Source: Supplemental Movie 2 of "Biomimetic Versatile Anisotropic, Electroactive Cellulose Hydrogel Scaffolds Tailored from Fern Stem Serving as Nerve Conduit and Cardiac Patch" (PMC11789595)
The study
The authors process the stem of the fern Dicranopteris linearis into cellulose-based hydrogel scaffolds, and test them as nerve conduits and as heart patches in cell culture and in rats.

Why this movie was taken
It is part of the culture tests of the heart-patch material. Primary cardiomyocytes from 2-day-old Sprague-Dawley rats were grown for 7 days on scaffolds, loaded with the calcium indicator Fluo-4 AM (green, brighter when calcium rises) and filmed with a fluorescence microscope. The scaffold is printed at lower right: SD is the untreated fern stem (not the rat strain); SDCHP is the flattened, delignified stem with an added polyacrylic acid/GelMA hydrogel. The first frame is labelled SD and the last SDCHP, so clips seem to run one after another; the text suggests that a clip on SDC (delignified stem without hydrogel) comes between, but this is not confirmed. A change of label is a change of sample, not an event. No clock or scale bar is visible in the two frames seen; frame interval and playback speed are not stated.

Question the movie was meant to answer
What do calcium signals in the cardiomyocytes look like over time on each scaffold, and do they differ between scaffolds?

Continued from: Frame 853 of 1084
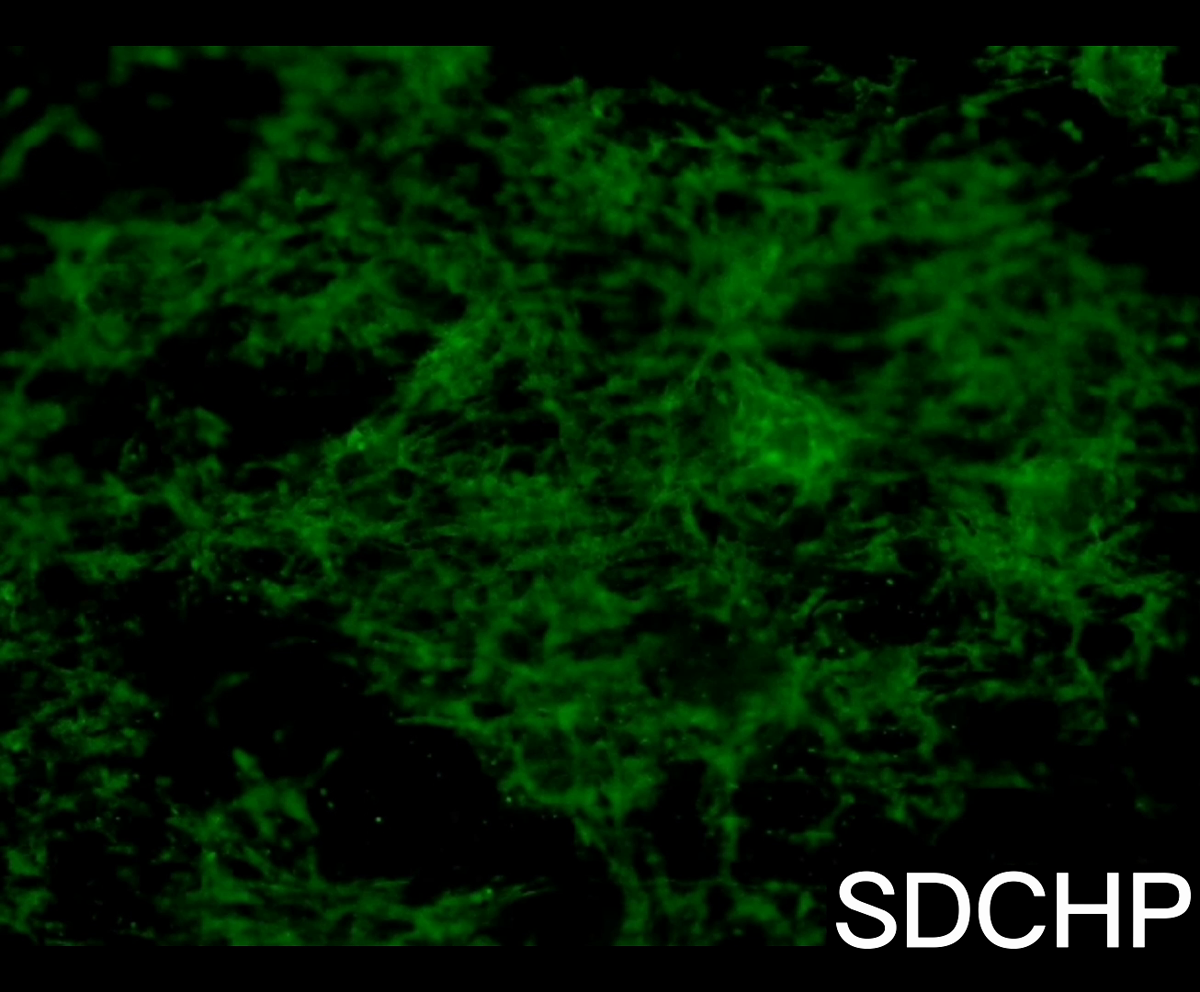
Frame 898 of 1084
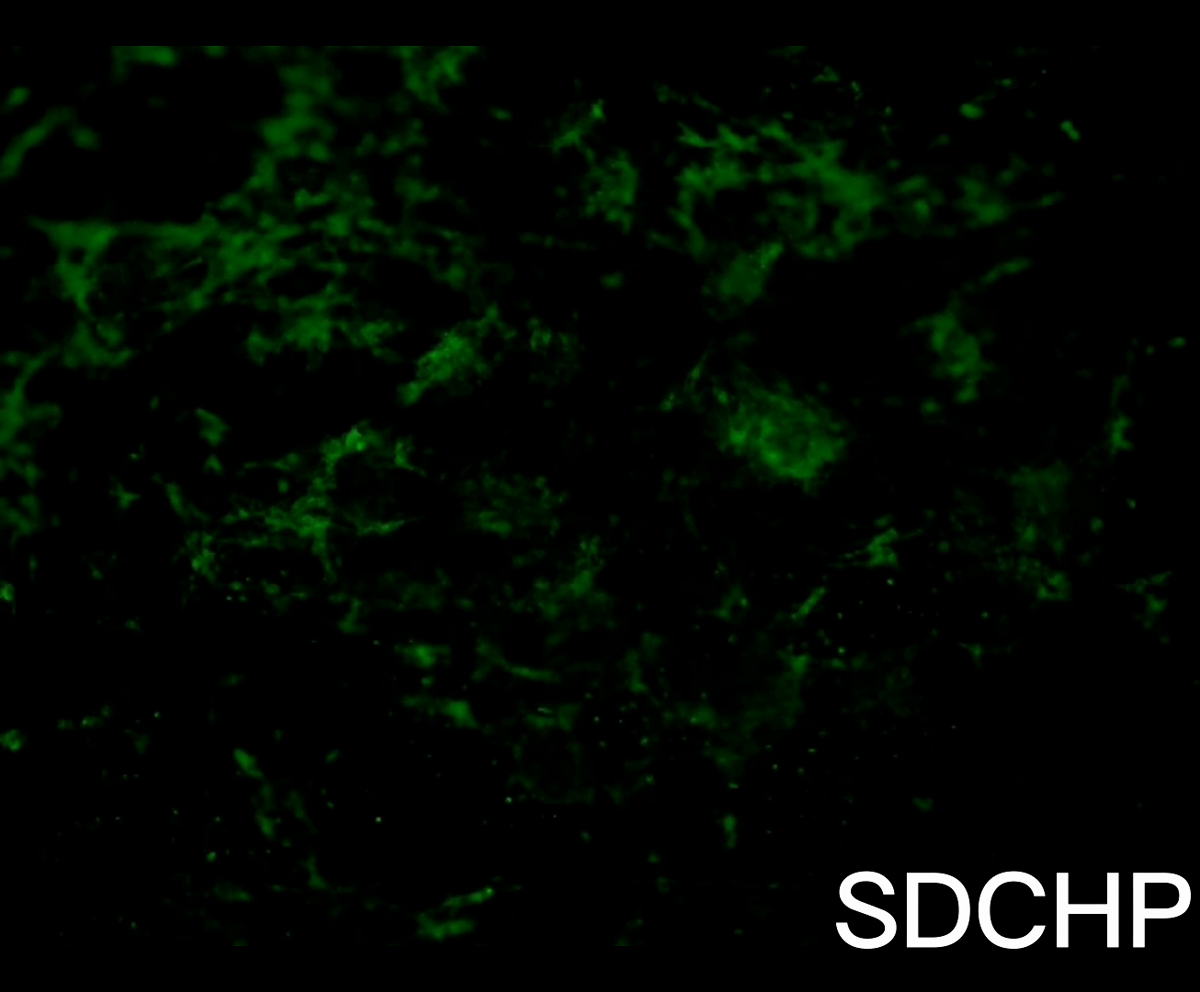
The SDCHP network clears its second calcium transient and rests, with the upper network again the last to peak. At 855 Fluo-4 is already falling in the large aggregate, its flank and the mesh around them, but the blurred upper network is still rising. All of them are near resting level by 863, and many connecting cells are dark again. This delay of a few frames in a network that otherwise fires and recovers together fits well-coupled cells with conduction toward the upper network, and SERCA and sodium-calcium exchange clearing calcium in each. The same aggregates and strands stay lit at rest as before; they are probably thicker or more heavily dye-loaded, or hold more resting calcium, and some may be non-muscle cells.

From 863 to 898 the network as a whole stays quiet, but scattered single cells brighten and dim alone, probably poorly coupled cells or non-muscle cells. The resting signal drifts down slowly, probably through bleaching or dye loss. The second rise came about 40 frames after the first, yet a third has not appeared about 50 frames after the second. The pacemaker is therefore either not strictly regular at that interval or fails to capture the network on some cycles. No contraction is clear.

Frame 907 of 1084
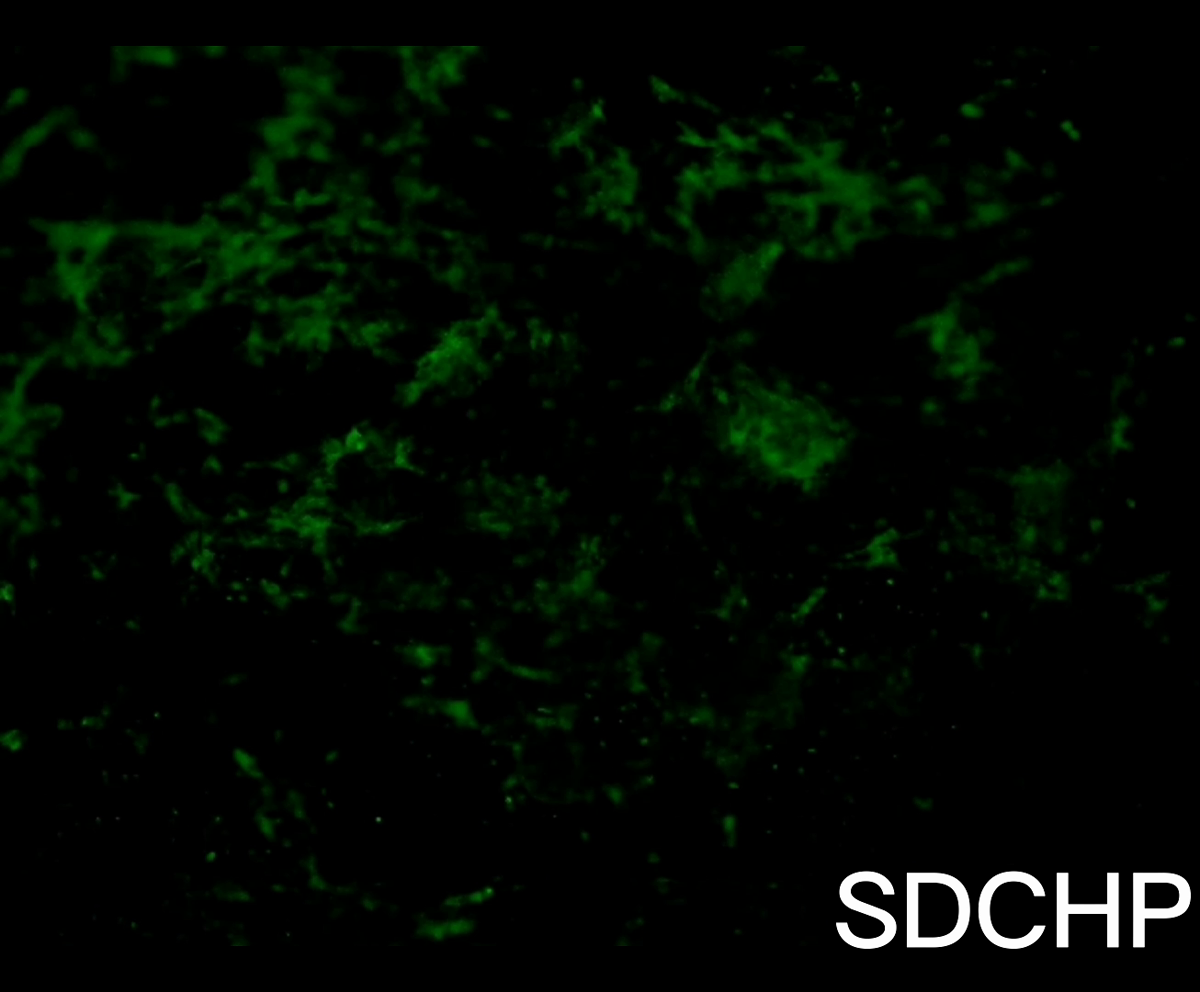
The SDCHP network fires its third transient and clears most of it within a few frames. At 898 it is at rest. By 901 Fluo-4 is high in the large aggregate, its flanking strands and a dense mesh of previously dark cells, so the same wide network has been recruited again, while the blurred upper network has only partly risen. The image therefore probably catches the front before it has filled that side, the same late region as in the first two beats. This supports conduction through gap junctions, though the starting site falls between two views.

The signal is still high at 903 and close to rest at 904, with a faint excess remaining at 907, most clearly in the upper network. The upper network's peak is never shown, so images were probably skipped here and the steep fall cannot be read as fast clearance.

The rises are now about 40 and 50 frames apart. The third beat was not lost but somewhat later, which fits a mildly irregular pacemaker driving the network each time. Timing is uncertain by several frames, and no contraction is clear.

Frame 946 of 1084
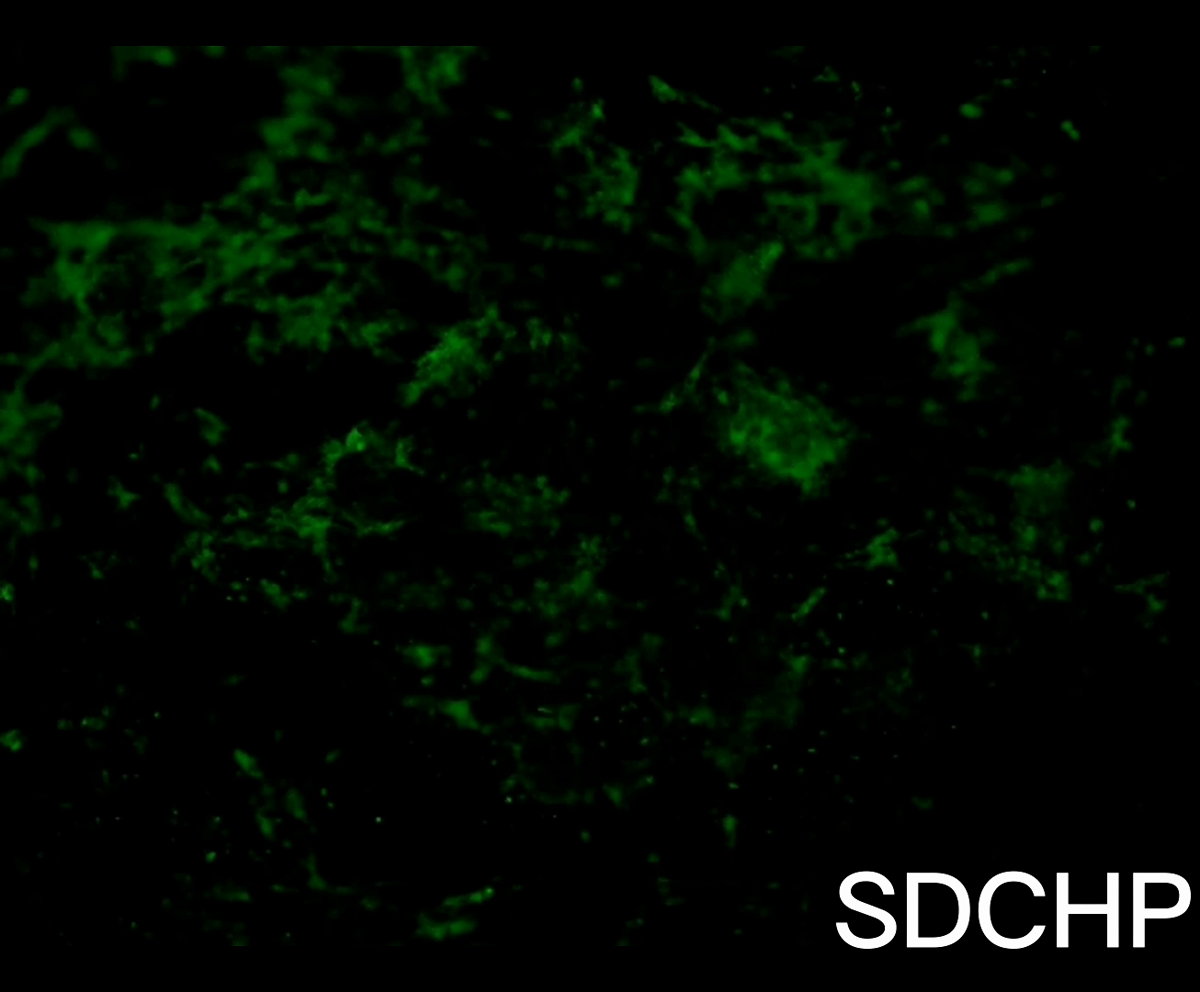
The SDCHP network rests after its third transient, then fires a fourth. By 917 most of the last faint Fluo-4 excess has gone, and the network as a whole stays low through 939. Scattered single cells still brighten and dim alone during this rest, so not every cell follows the shared beat; these may be poorly coupled muscle cells or fibroblasts.

At 941 calcium rises in the cells flanking the large aggregate and in the band below it. The large aggregate is only starting, and the upper network is still at rest. This is the same starting pattern as in the second beat, so one pacemaking region, on that flank or just outside the field, probably drives the network repeatedly. By 946 the flank has mostly cleared and the upper network is now modestly raised, with a faint excess in connecting cells. The culture-wide peak between these two images is not shown, so full recruitment is inferred, but an early flank followed by a late upper network fits another conducted beat.

The rise comes about 40 frames after the third, so the rhythm continues with mild irregularity. No contraction is clear.

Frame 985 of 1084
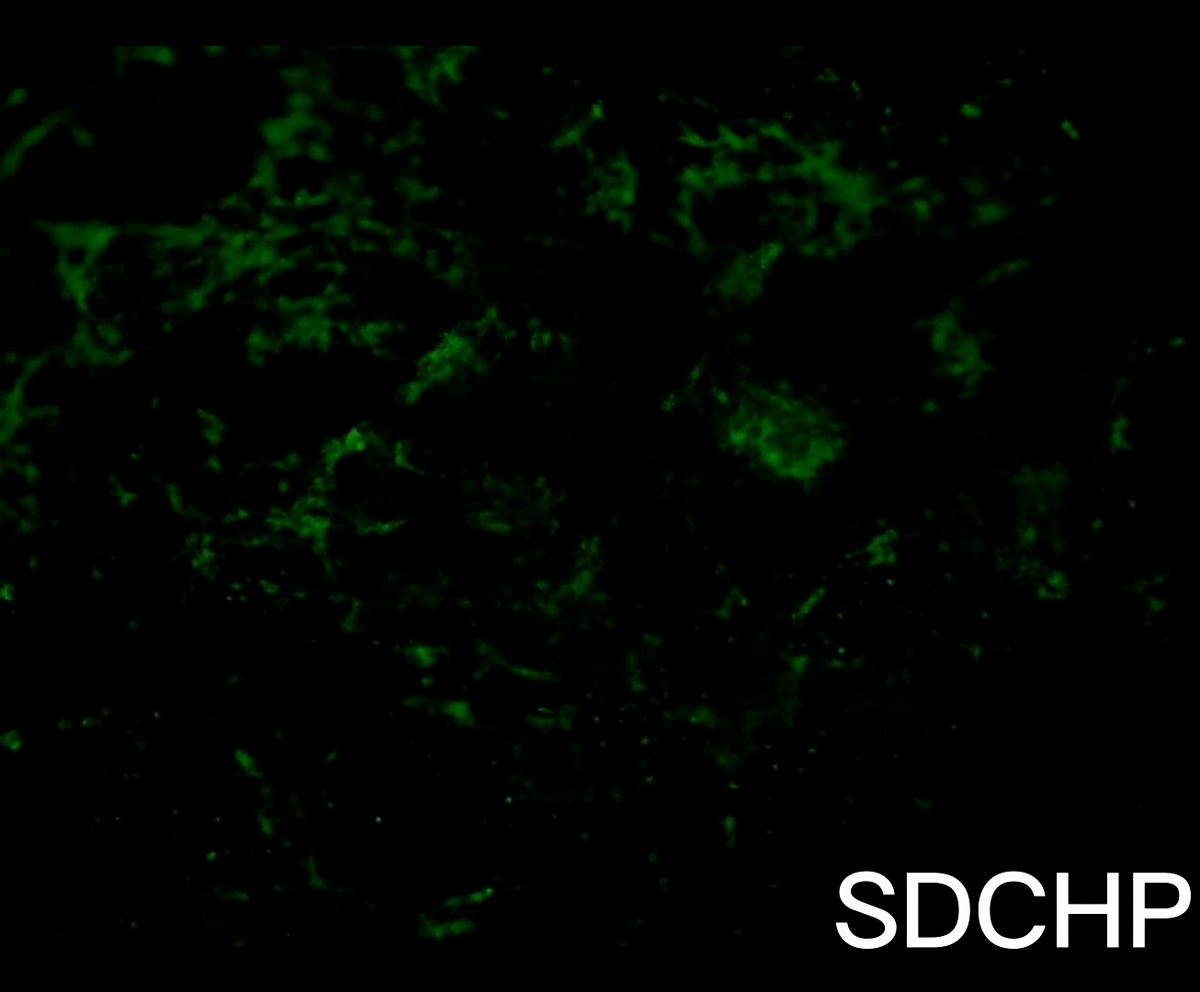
The SDCHP network clears the last calcium of its fourth beat and rests. The faint Fluo-4 excess at 946, strongest in the upper network and present in connecting cells around the large aggregate, is unchanged at 953 because the same image appears to be held. By 957 it has gone from most of the field. The upper network clearing last agrees with its late activation. SERCA and sodium-calcium exchange probably remove this remaining calcium.

From 957 to 985 the network as a whole stays low and dims slowly, probably through bleaching or dye loss. Scattered single cells nevertheless fire alone, several of them near 971, including a thin cell at the field's edge and small cells beside the strands, and their neighbours do not follow. Some of these cells have flashed between earlier beats too. They probably have their own rhythm and weak coupling to the network, or are non-muscle cells.

By 985 about 45 frames have passed since the fourth rise, so the next beat is due. The bright aggregates and strands keep their shape, with no clear contraction.

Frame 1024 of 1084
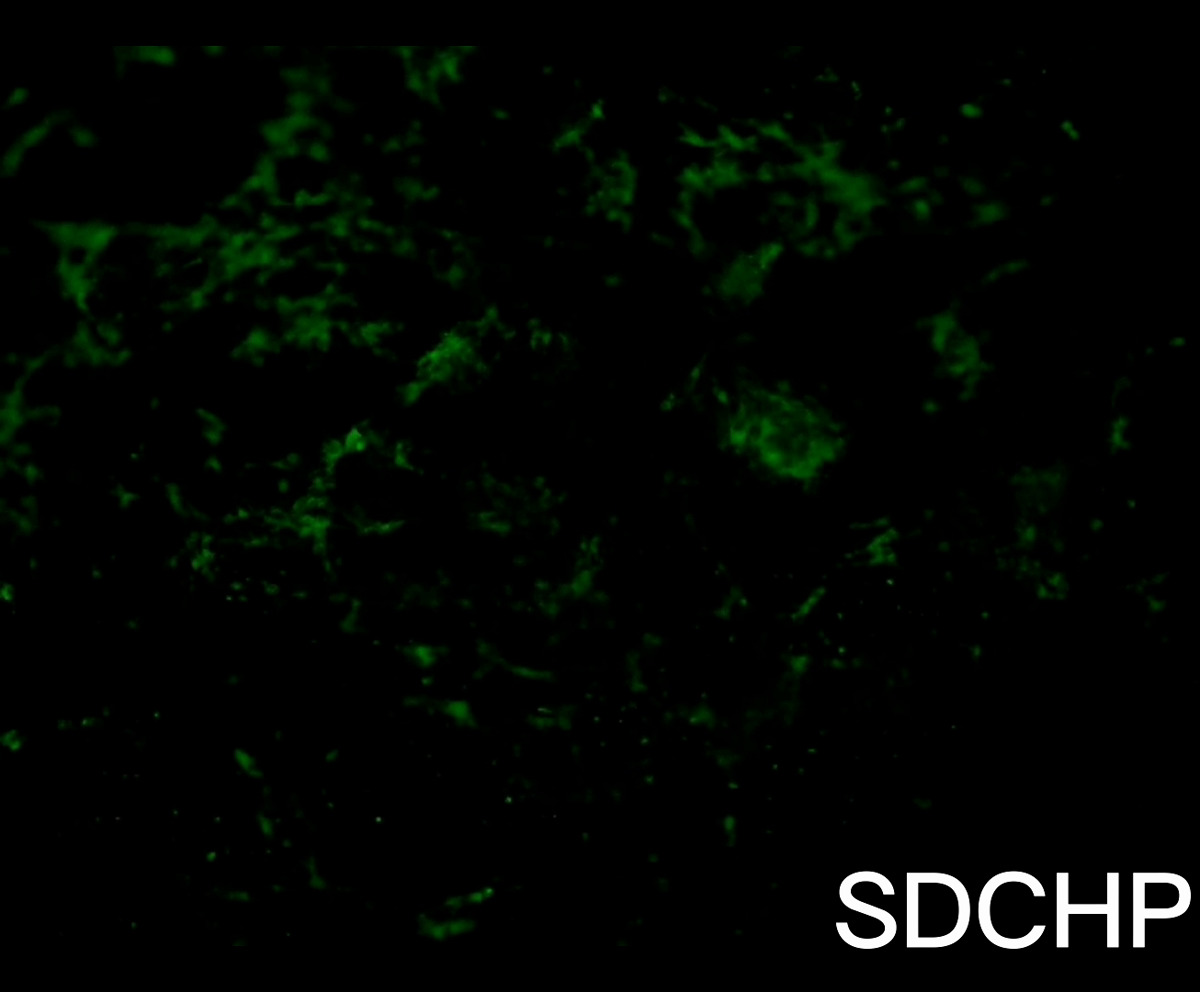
The SDCHP network fires another wide calcium transient and returns to rest. Fluo-4 is low at 985, but from 987 it is raised in the large aggregate, the strands, the cells below them and, most strongly, the blurred upper network, where cells that were dark at rest fill the gaps. The flank that led earlier beats is only moderately raised, far below its level in the third beat. With the upper network brightest, this image probably shows a late phase of the beat, after the early cells have begun to clear, and the peak itself is not shown. Excitation probably still spreads reliably through gap junctions.

By 1005 most of the signal has cleared, probably through SERCA and sodium-calcium exchange, and the network as a whole stays quiet to 1024. Scattered single cells brighten alone during this rest, many near 1015, so a minority is not bound to the shared beat. The rise comes about 45 frames after the fourth, in line with the earlier spacing of 40 to 50 frames, so no beat has been skipped. Resting at 1024 fits a next beat not yet due. No contraction is clear.

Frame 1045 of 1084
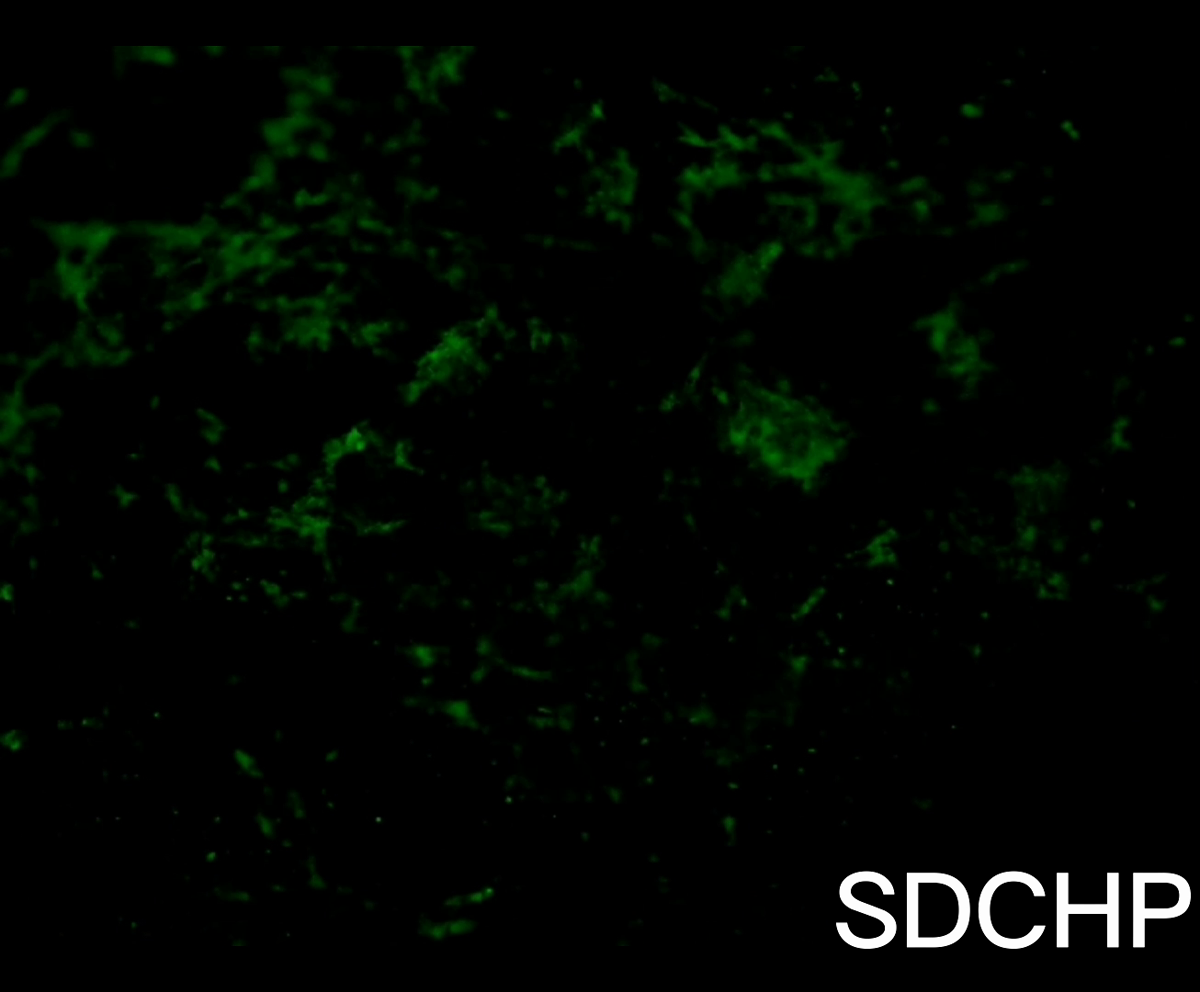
The SDCHP network fires again. At 1024 it is at rest; by 1027 Fluo-4 is high in the large aggregate, the strands, the upper network and the cells below. The same image appears to be held from 1027 to 1037, so neither the rise nor a true plateau is recorded. By 1041 most of the signal has cleared and by 1045 it is near rest. A wide rise and fall fit an action potential triggering sarcoplasmic reticulum release across the network, followed by SERCA and sodium-calcium exchange, but the time course cannot be read.

Spindle-shaped cells, dark at rest, light up between the large aggregate and the smaller one above it, a plausible gap-junction bridge. No start is shown, so direction stays open. The upper network is already strongly raised while the flank and the large aggregate are below their levels in the third beat, which would fit a mid-beat view after the front has crossed the field; a smaller beat is also possible.

This rise comes about 40 frames after the last, so the rhythm continues with mild irregularity. Recruitment is far wider than on SD or SDC. No contraction is clear.

